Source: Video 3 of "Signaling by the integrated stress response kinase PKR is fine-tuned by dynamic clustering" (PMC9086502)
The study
PKR detects double-stranded RNA and, once active, phosphorylates the translation factor eIF2α as part of the integrated stress response. The authors use live microscopy of H4 human neuroglioma cells to follow where PKR is and how it behaves when it is activated.

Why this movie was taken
It is part of the work comparing PKR with RNA granules. The cells stably express mRuby-PKR (red, shows where PKR is) in place of endogenous PKR, which is knocked down by CRISPRi. They also express GFP-Dcp1a (green), a marker of processing bodies, which are cytosolic granules involved in mRNA metabolism. PKR is activated with transfected poly I:C, a synthetic double-stranded RNA; the exact delay between its addition and the first frame is not stated. Single panel, red and green merged, spinning-disc confocal (the text calls it superresolution). One image per minute for 90 min; the clock is printed in the frame. Scale bar 10 µm.

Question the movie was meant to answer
How are PKR and processing bodies distributed in the cell after poly I:C, and how does their spatial relation behave over time?

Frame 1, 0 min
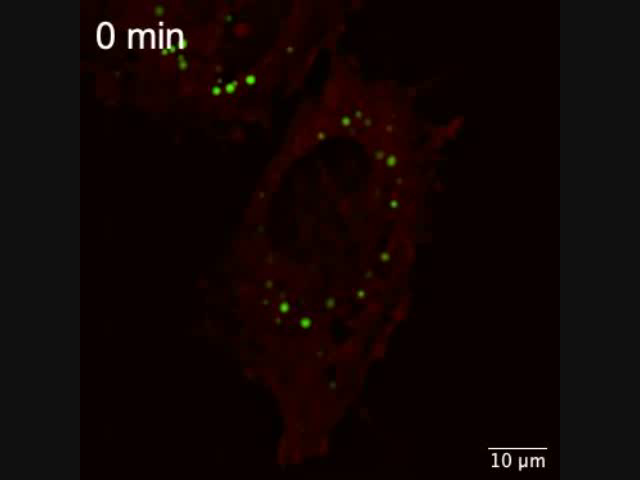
PKR is still in its dispersed state here: mRuby-PKR spreads diffusely through the cytosol of the central cell and is much weaker in the nucleus, with no obvious PKR-rich assemblies. PKR normally waits as a largely inactive soluble kinase. From other work, its two double-stranded RNA-binding domains let several molecules load onto one long duplex, where their kinase domains dimerise and autophosphorylate. Active PKR then phosphorylates eIF2α, which inhibits eIF2B and slows translation initiation. Poly I:C supplies that duplex, mimicking viral RNA, but it is unlabelled, so neither its arrival in the cytosol nor kinase activity can be read directly.

Processing bodies are already present before any visible PKR reorganisation. GFP-Dcp1a, a cofactor of the decapping enzyme, concentrates in some twenty round bodies, the largest about 1–1.5 µm across, mostly in the cytoplasm around the nucleus; the neighbouring cell has them too. Their rounded shape fits the condensates of repressed mRNA and decay proteins known from other studies. A few dimmer bodies look slightly mixed in signal, but this could be diffuse PKR overlapping them, so it is weak evidence of recruitment.

The experiment asks whether activated PKR gathers into assemblies, and whether these form inside, beside or apart from processing bodies.

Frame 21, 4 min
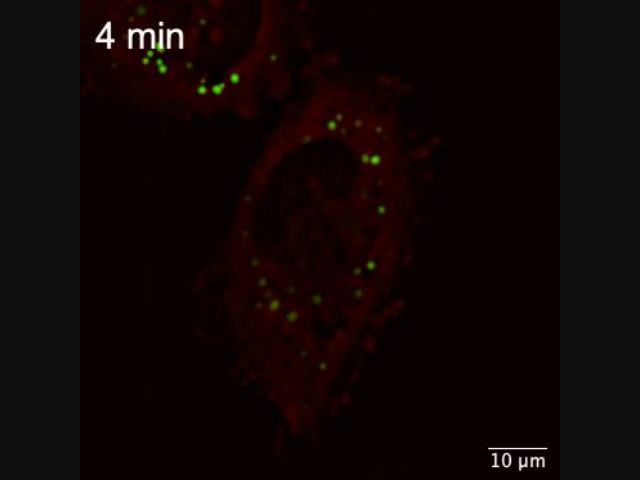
PKR has not visibly responded yet. mRuby-PKR still fills the cytosol diffusely and remains weak in the nucleus, with no new bright assembly inside or beside a processing body. This does not rule out early activation: single PKR dimers on short stretches of poly I:C would be lost in the soluble pool, and eIF2α phosphorylation is not reported here.

The processing bodies persist as separate, mobile granules. Beyond the shared shift of both cells, a pair beside the upper nucleus changes orientation and ends up almost touching, yet stays as two bodies. Contact is evidently not enough for immediate fusion, if they truly meet in depth. Their jostling is probably confined diffusion among organelles and cytoskeleton, and their changing brightness more likely reflects movement through the focal plane than Dcp1a gain or loss.

The cell's lower end tapers and draws back by several micrometres, probably ordinary edge retraction, though a focus change may contribute; nothing here links it to PKR.

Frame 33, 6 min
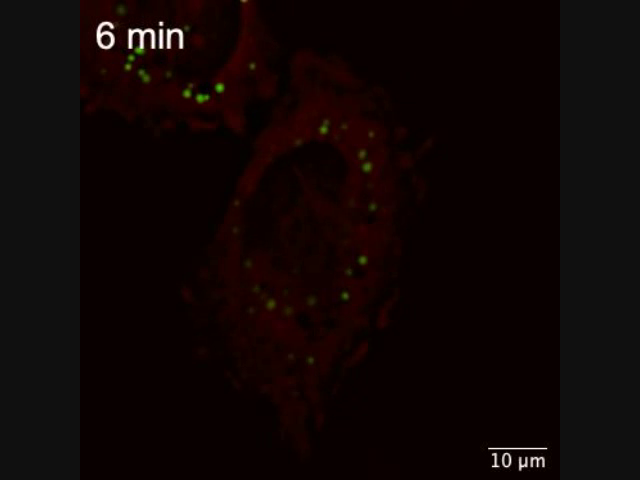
PKR is still soluble in the central cell: mRuby-PKR stays diffuse in the cytosol, with no cluster inside or beside a processing body. A bright spot with mixed signal enters at the cut-off edge of the neighbouring cell. It could be an early PKR assembly, but it is too truncated to judge.

The processing bodies show that their contacts are reversible. The pair beside the upper nucleus swings from side by side to nearly end to end and opens a small gap, which strengthens the view that they were close neighbours and had not begun to fuse. Meanwhile two bodies above the nucleus move together until they almost touch. This fits granules jostling in crowded cytoplasm, though depth is unresolved.

The cell's lower tip extends again and a thin, lobed margin becomes visible at its upper end, so the earlier retraction was probably ordinary edge dynamics or focus. A faint PKR line still crosses the nucleus, as it has since the first minute. It is probably cytoplasm in an envelope fold: a structure that persists unchanged does not suggest PKR entering the nucleus.

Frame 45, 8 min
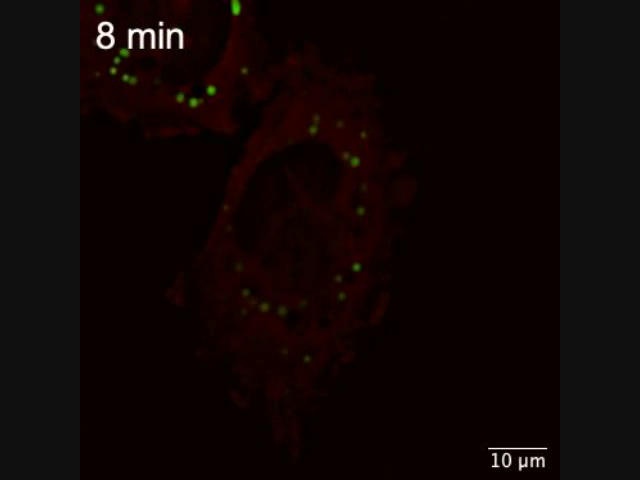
PKR remains soluble. mRuby-PKR is still diffuse in the cytosol and weak in the nucleus of the central cell, with no assembly in or beside a processing body, so any activation so far is below what this reporter can show. The mixed-signal spot at the cut-off edge of the neighbouring cell, which I suggested might be an early PKR assembly, now lies further inside the field and is dominated by GFP-Dcp1a. It is better read as a large processing body, or two touching ones, so it is no longer good evidence for PKR clustering.

The processing bodies keep exchanging neighbours without visible fusion. The pair beside the upper nucleus swings side by side again and its upper member dims, probably by leaving the focal plane. The two bodies above the nucleus, nearly touching before, separate slightly. Such reversible contacts fit confined jostling, and suggest that brief proximity to another granule is normal here, a useful baseline for judging any later PKR contact.

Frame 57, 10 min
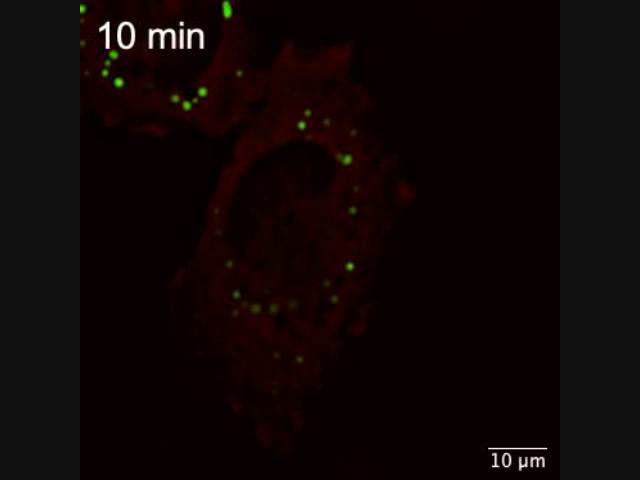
Two processing bodies in the neighbouring cell probably fuse. At 8 min they sit side by side below a short arc of bodies; by 9 min they form one elongated body, and by 10 min a single round, brighter one. Joining and rounding within about two minutes is what liquid-like condensates do under surface tension, pooling their Dcp1a. One body sliding over the other in depth could look similar, so staying single in later frames would strengthen the case. Contact can therefore probably lead to merging, though not always: the pair above the central nucleus moves further apart, and the pair beside it stays close but still distinguishable.

PKR takes no visible part. It remains diffuse in the cytosol, with no assembly at the apparent fusion site or elsewhere, so this looks like ordinary processing-body behaviour.

The central cell's upper margin spreads into a broader, angular sheet, probably lamellar protrusion. The faint line across its nucleus fades, fitting an envelope fold leaving focus.

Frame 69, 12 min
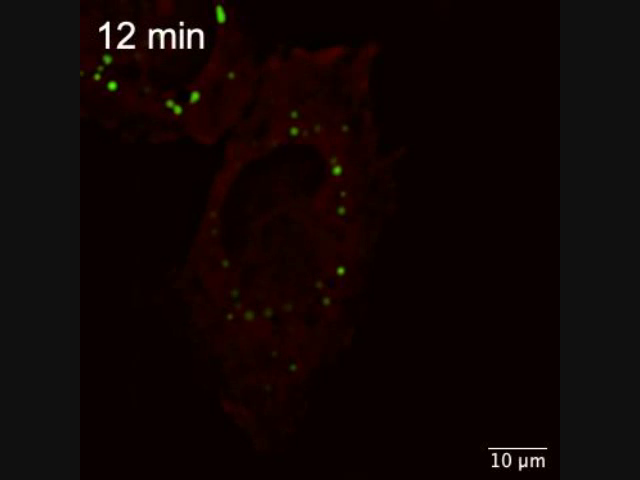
PKR still has not visibly assembled: mRuby-PKR stays diffuse in the cytosol and weak in the nucleus, with no cluster in or beside a processing body. A PKR-bright patch at the central cell's edge, beside the upper nucleus, is replaced by thin projections by 12 min, so it was probably a small ruffle or bulge of thicker cytoplasm rather than clustered kinase. The cell's upper margin meanwhile spreads wider, with a brighter rim that fits continuing protrusion and ruffling.

The neighbouring cell's probably fused processing body stays single and round, which strengthens the case for coalescence. Nearby, a small body closes on a larger one and by 12 min appears as a bulge on its side, perhaps the start of another fusion, while the two bodies next to them come into apparent contact but remain distinct. In the central cell, the pair above the nucleus draws closer and then separates, and the pair beside it swings end to end without merging.

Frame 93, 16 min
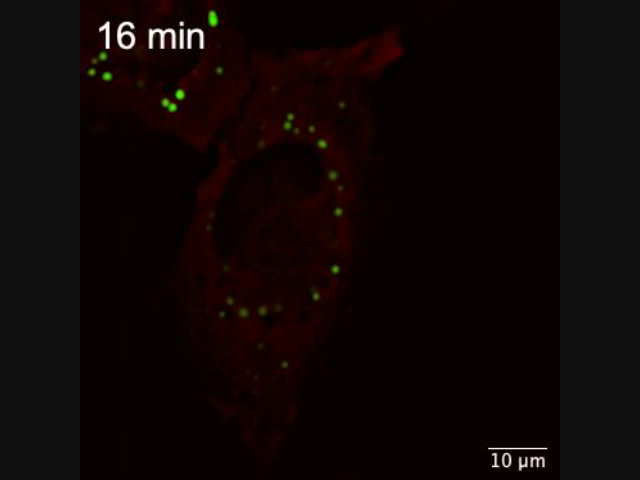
PKR remains soluble: mRuby-PKR is still diffuse in the cytosol and weak in the nucleus, with no assembly in or beside a processing body. Its brighter signal at the central cell's upper corner follows an edge that extends into a broad projection, while the thin projections along the adjacent side withdraw. This is probably thicker, ruffling cytoplasm rather than clustered kinase.

In the neighbouring cell, the body that carried a bulge rounds up by 13 min and stays single through 16 min, supporting a second liquid-like fusion. The two bodies beside it still touch without merging, so contact alone does not set the pace; surface properties, tethering or separation in depth could hold them apart.

The pair beside the upper nucleus finally parts. One member moves along the nuclear envelope to roughly 5 µm away, confirming that they were separate granules, while the other dims, probably by leaving focus. The pair above the nucleus draws close again but remains two bodies.

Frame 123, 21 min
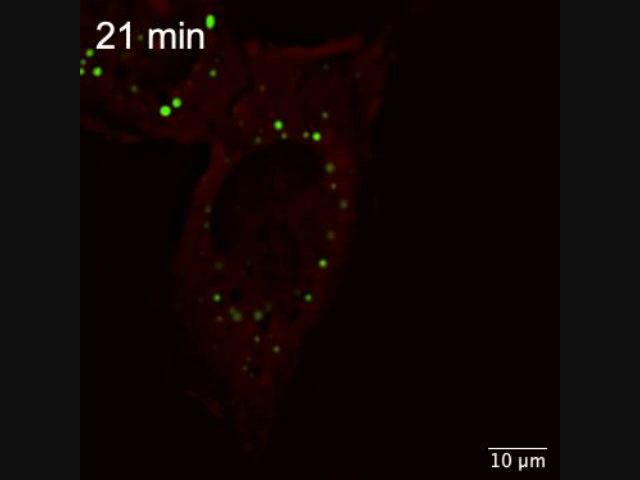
Processing bodies that had touched without merging now probably fuse. In the neighbouring cell, the touching pair becomes one elongated body by 18 min and is nearly round by 20–21 min. Above the central nucleus, the two bodies that had repeatedly approached and parted are still separate at 18 min, but one brighter body replaces them at 19 min and stays single. Together with the earlier fusions, this suggests a slow, variable wait followed by quick merging and rounding, as expected for liquid-like condensates. The delay may reflect tethering, surface properties or separation in depth, and overlap in depth is not fully excluded.

PKR still has no distinct assembly, even at these apparent fusion sites. Several small, dim bodies have a mixed signal, but diffuse mRuby-PKR could explain it.

The upper-corner projection thins and largely withdraws while a PKR-bright ridge forms along the adjacent margin by 21 min. This supports shifting ruffles of thick cytoplasm rather than clustered kinase.

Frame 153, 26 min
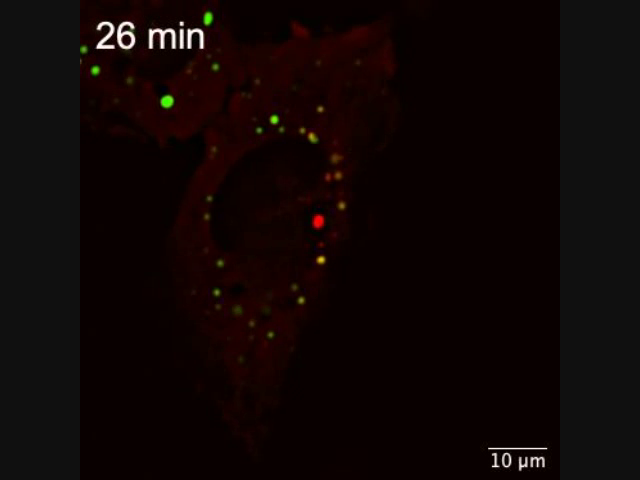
PKR now abruptly leaves its dispersed state in the central cell. Between 24 and 25 min, an mRuby-PKR assembly nearly 2 µm long, with no evident Dcp1a, appears at the nuclear margin. Nearby processing bodies gain PKR signal at the same time: the body just below it has mixed signal by 25 min, and by 26 min others along that side of the nucleus and above it follow. They retain Dcp1a, so PKR is joining existing granules.

Bodies across the nucleus change little, as do those in the neighbouring cell, so the response is local at first. One guess is that an endosome or transfection complex ruptures, exposing dense poly I:C that gathers soluble PKR, while released duplexes spread and bring PKR to processing bodies. Entry into focus could explain the large assembly, but hardly the simultaneous change in its neighbours. Kinase activity is still not reported.

In the neighbouring cell, two large bodies probably fuse, elongating at 24 min and rounding by 26 min, without visible PKR.

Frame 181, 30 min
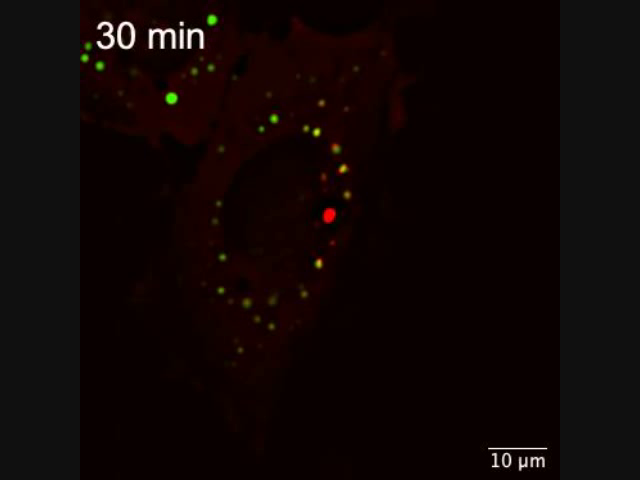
PKR in the central cell moves beyond simple mixing and begins to separate from Dcp1a on the processing bodies it joined. In the granule below the large assembly, mRuby-PKR and Dcp1a overlap completely at 25–27 min; their centres then move about 0.1 µm apart by 28–29 min and slightly more by 30 min, PKR taking the upper edge. Of two bodies above the assembly, the upper separates by about 0.25 µm by 30 min; the lower looks two-sided more intermittently. This order, mixing first and sorting within minutes, suggests demixing in place, though small PKR clusters docking is not excluded. Movement between channel exposures could mimic offsets, so persistence matters.

Recruitment meanwhile spreads well beyond the assembly. Bodies at the lower nuclear end carry about half as much PKR signal again for the same Dcp1a brightness by 27–29 min, still fully mixed, while far-side bodies change little and the neighbour's do not.

The large assembly enlarges slightly without evident Dcp1a. PKR-rich puncta are prominent around it at 27–28 min, then fewer remain. Diffuse perinuclear PKR falls by roughly a quarter to a third after 24 min but holds steady in the neighbour, fitting depletion of the soluble pool.

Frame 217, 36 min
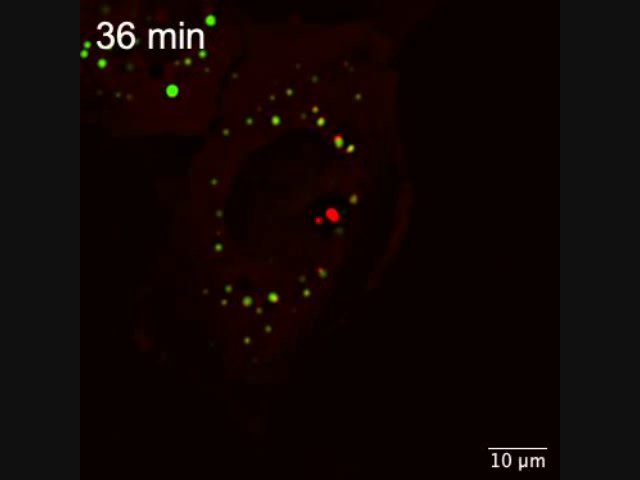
PKR now holds a separate domain against a processing body instead of mixing back into it. On the granule beside the upper nucleus, an mRuby-PKR cap stays attached to a Dcp1a-rich body from 31 to 36 min, although both move. The lower granule also shows a PKR-rich edge at several times, but dims in between. Such persistence weakens the channel-timing explanation and favours two docked but immiscible assemblies, perhaps PKR clustered on poly I:C held against a condensate of repressed mRNA.

Small PKR puncta may supply these caps. One approaches the granule just below the capped body, touches it by 32–33 min and then fades, so it either joined or left focus. Another settles beside the large assembly and brightens without merging; both lack clear Dcp1a, suggesting that PKR can cluster without a processing body. The dark halo around the large assembly is probably image processing, not local PKR depletion.

Far-side bodies remain Dcp1a-dominated, and the neighbouring cell still shows no PKR response.

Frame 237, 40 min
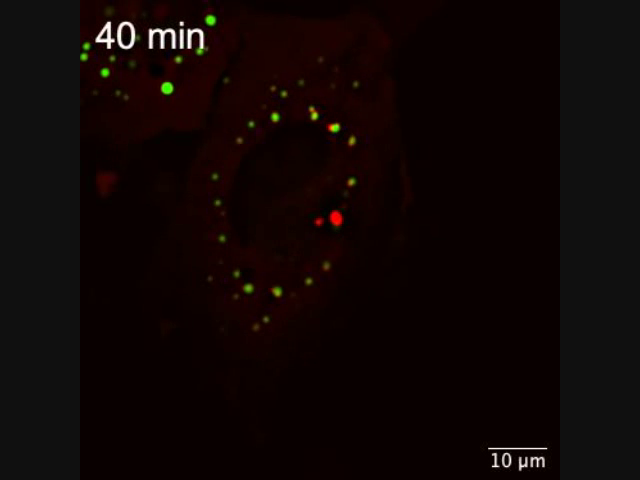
PKR's cap remains docked on the processing body beside the upper nucleus while its orientation changes. The mRuby-PKR-rich side turns from the top of the Dcp1a body to its upper left by 37–39 min, then to its left at 40 min, without spreading through it. Either the pair tumbles as a unit or the cap slides over the surface; a fixed channel offset could do neither. Just above, a small PKR-rich body with mixed signal closes on a Dcp1a-rich granule and touches it by 39–40 min but stays distinct. Caps may therefore arise partly by docking of preformed PKR clusters, not only by demixing in place.

Contact does not always last in this form: the lower granule loses its sharp PKR edge after 36 min and looks mixed, through rotation, focus or dispersal.

The large assembly changes outline slightly, but its smaller companion does not merge. Far-side granules and the neighbouring cell still lack a clear PKR response; the faint PKR patch below the neighbour is probably a cell protrusion rather than an assembly.

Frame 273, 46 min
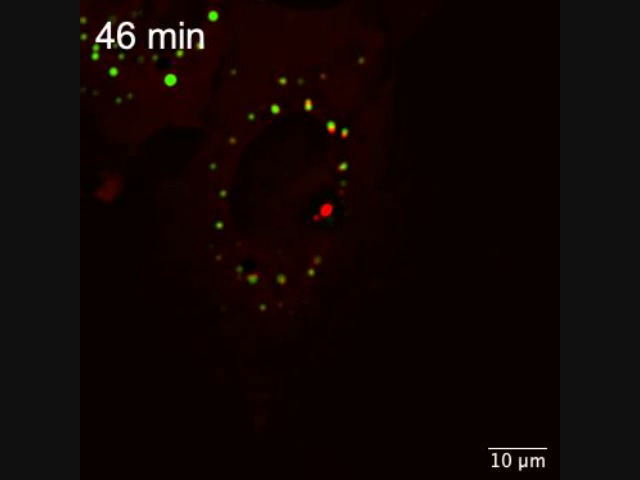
PKR's two-sided arrangement now spreads to more processing bodies and holds. The PKR cluster that had just touched the granule above the nucleus stays docked from 42 to 46 min, forming an mRuby-PKR-rich end on a Dcp1a-rich body, without mixing through it. This supports docking of preformed clusters as one route to a cap. On the first capped granule, PKR swings from the side to the underside by about 41–42 min and stays there. The granule just below resolves from mixed signal into Dcp1a-rich and PKR-rich sides by 46 min. Because neighbouring granules carry PKR on opposite sides in the same frame, a simple channel offset cannot explain them.

The large assembly's small companion moves closer, from about 3 to 2 µm, and dims, perhaps losing PKR or leaving focus. At the lower nuclear end, where bodies had already gained mixed PKR signal within minutes of the first assembly, a PKR-rich fringe appears on the body beside a darkening vacuole-like space at 43–46 min. The body beneath the nucleus shows a weaker, intermittent PKR edge. Separation is therefore beginning there later than recruitment did. The neighbouring cell still shows no PKR response.

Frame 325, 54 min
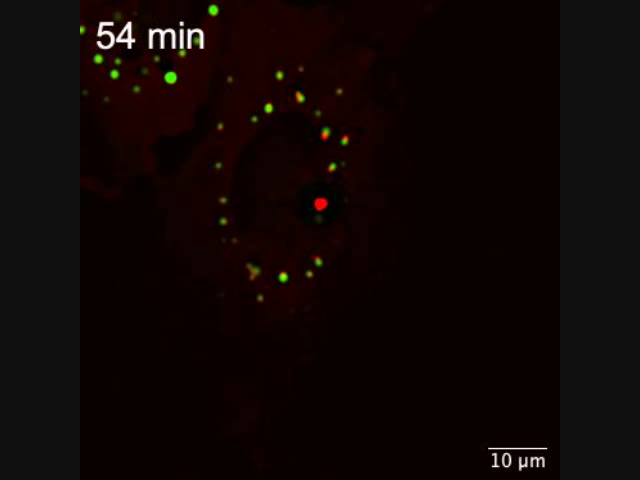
PKR's two-sided arrangement becomes clear on more processing bodies at the lower nuclear end. The lower-right granule, mixed at 46 min, resolves by 51–54 min into PKR-rich and Dcp1a-rich sides whose centres lie about 0.3 µm apart; its PKR side points up, then right, then upper left within those minutes. The body beneath the nucleus carries a PKR cap at 53–54 min, when it also brightens; coming into focus may have revealed a cap hinted at earlier. These bodies had gained mixed PKR signal within about five minutes of the first assembly, so slow arrival of PKR is not the likely reason for the delay. More probably demixing is slower where a granule holds less PKR, or needs a further PKR cluster to dock.

Existing pairs stay docked but keep turning. On the outermost granule beside the upper nucleus, PKR passes from the underside to the upper left by 48–49 min, back to the lower left, and to the top by 54 min, while its neighbour keeps PKR underneath.

The large assembly's companion fades over 46–52 min without visible merging, so dispersal or leaving focus is likelier than fusion. The vacuole-like space closes or leaves focus, and bodies beside it form an irregular, mixed group. PKR still forms no clear assembly in the neighbouring cell.

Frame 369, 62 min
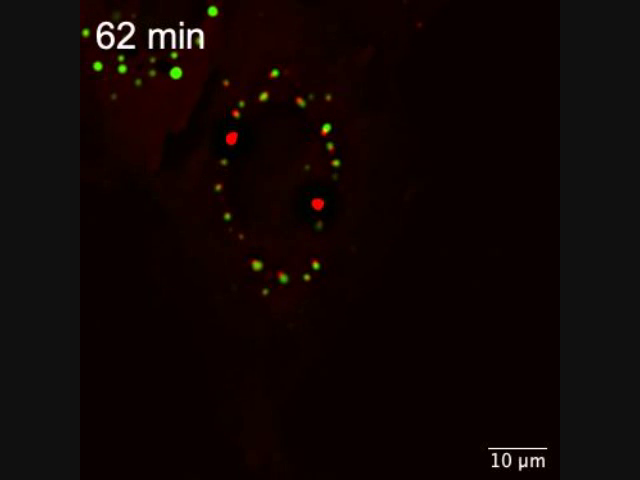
PKR forms a second large assembly, this time on the far side of the nucleus, which had responded least. It is absent at 59 min and nearly 2 µm across by 61 min, rich in mRuby-PKR and without evident Dcp1a, like the first. By 62 min, processing bodies around it carry more PKR: the one just above has a PKR-rich side, and the signal in others along that margin is more mixed. This repeat favours separate, abrupt exposures of dense poly I:C, perhaps from another ruptured endosome, over PKR spreading only from the first site. Still, the body above already looked mixed by 56 min, so some PKR probably arrived earlier; movement into focus could also explain the sudden appearance.

The first assembly and several two-sided granules persist. The irregular group at the lower nuclear end compacts into a rounder body with a PKR-rich edge, probably by coalescence. The neighbouring cell shows no PKR response even close to the new assembly, so the trigger appears confined within a cell.

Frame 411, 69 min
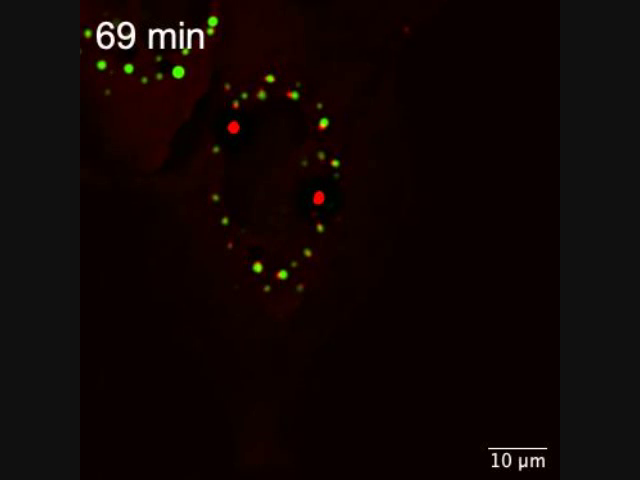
PKR's second large assembly persists, which makes a brief passage through focus less likely. Around it, PKR does not reach every granule equally: the processing body just below keeps an unchanged, mixed signal, while the next one along that margin shows a PKR-rich edge at 62–64 min that then fades, by rotation or dispersal. Beneath the first assembly, a body that was dim at 62 min shows a PKR-rich upper side by 66–67 min. Its Dcp1a signal rises almost threefold at the same time, so it probably moved into focus, and the cap may be older than its appearance.

Both large assemblies change outline in opposite ways. The first, nearly round at 62 min, is stretched to about 2.2 × 1.6 µm at 65–68 min, whereas the second rounds from about 2.2 × 1.8 to 2.0 × 1.8 µm by 69 min. Neither fuses with a processing body. Processing bodies rounded within a few minutes of fusing, so the slower, reversible shape changes here may reflect a stiffer PKR–poly I:C network, although tumbling could also contribute.

PKR and Dcp1a remain side by side on several granules, most sharply above the nucleus, where one pair turns to lie left to right by 69 min. Docking is therefore durable without mixing. The neighbouring cell still shows no PKR assembly.

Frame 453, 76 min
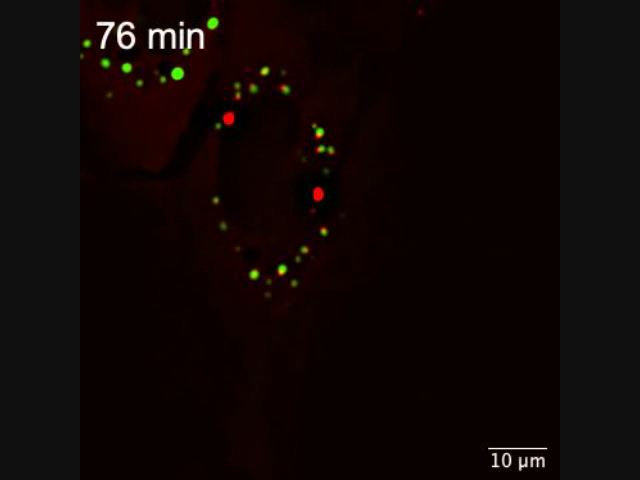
PKR and Dcp1a remain docked but unmixed, and their contacts keep reorienting. On one processing body below the nucleus, the mRuby-PKR side moves from its left to its underside by about 71 min and stays there, while its companion loses its clear PKR edge after 72 min through rotation, focus or dispersal. Beside the upper nucleus, a body with mixed signal shows PKR on its upper side at 71–72 min, looks mixed again at 73–74 min, and carries PKR on its lower left at 75–76 min as it nears another granule without merging. Such alternation fits a two-sided body turning end over end, so a granule that looks mixed in one frame may only be seen end on.

Both large PKR assemblies persist without visible Dcp1a. A processing body approaches the one nearer the neighbouring cell along the nuclear margin, closing from about 5 to 2 µm, yet remains Dcp1a-dominated. Proximity to concentrated PKR therefore does not quickly give a granule a cap; that may require accessible poly I:C or a docking cluster, though depth is unresolved.

In the neighbouring cell, two touching processing bodies join at 72 min and become one rounder body by about 75 min, probably by fusion. PKR there is still dispersed, so merging continues without visible PKR assembly.

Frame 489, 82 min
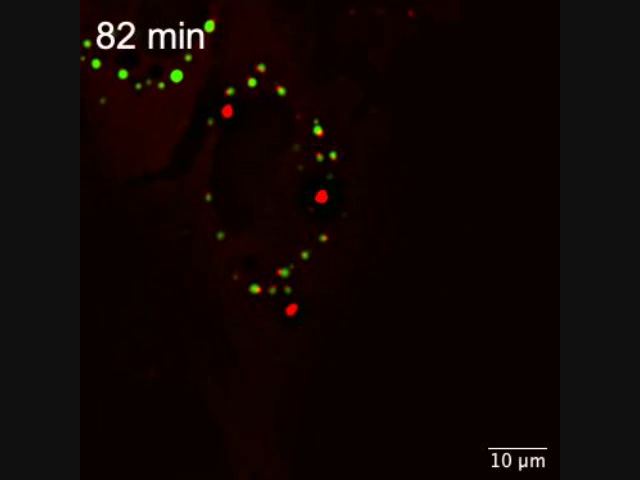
PKR forms a third large assembly in the central cell, this time just beyond the cluster of processing bodies at the lower nuclear end. It is absent at 79 min, about 1.8 × 1.3 µm at 80 min and 2.1 × 1.5 µm by 82 min, rich in mRuby-PKR and without evident Dcp1a. Three abrupt appearances at separate sites, at about 25, 60 and 80 min, each followed by a few minutes of apparent growth, favour discrete exposures of dense poly I:C, perhaps one endosome rupturing at a time. A focus shift remains possible, but the granules around it keep their focus reasonably well. Nearby, the Dcp1a-rich body under the nucleus shows a sharper PKR-rich side by 82 min, although rotation could have revealed a cap it already carried.

Above the second assembly, a small PKR-rich body closes on a Dcp1a granule; they form one mixed body by 80 min and a two-sided one by 82 min, further support for docking without mixing. The neighbouring cell's PKR remains dispersed, so the response still appears confined to one cell.

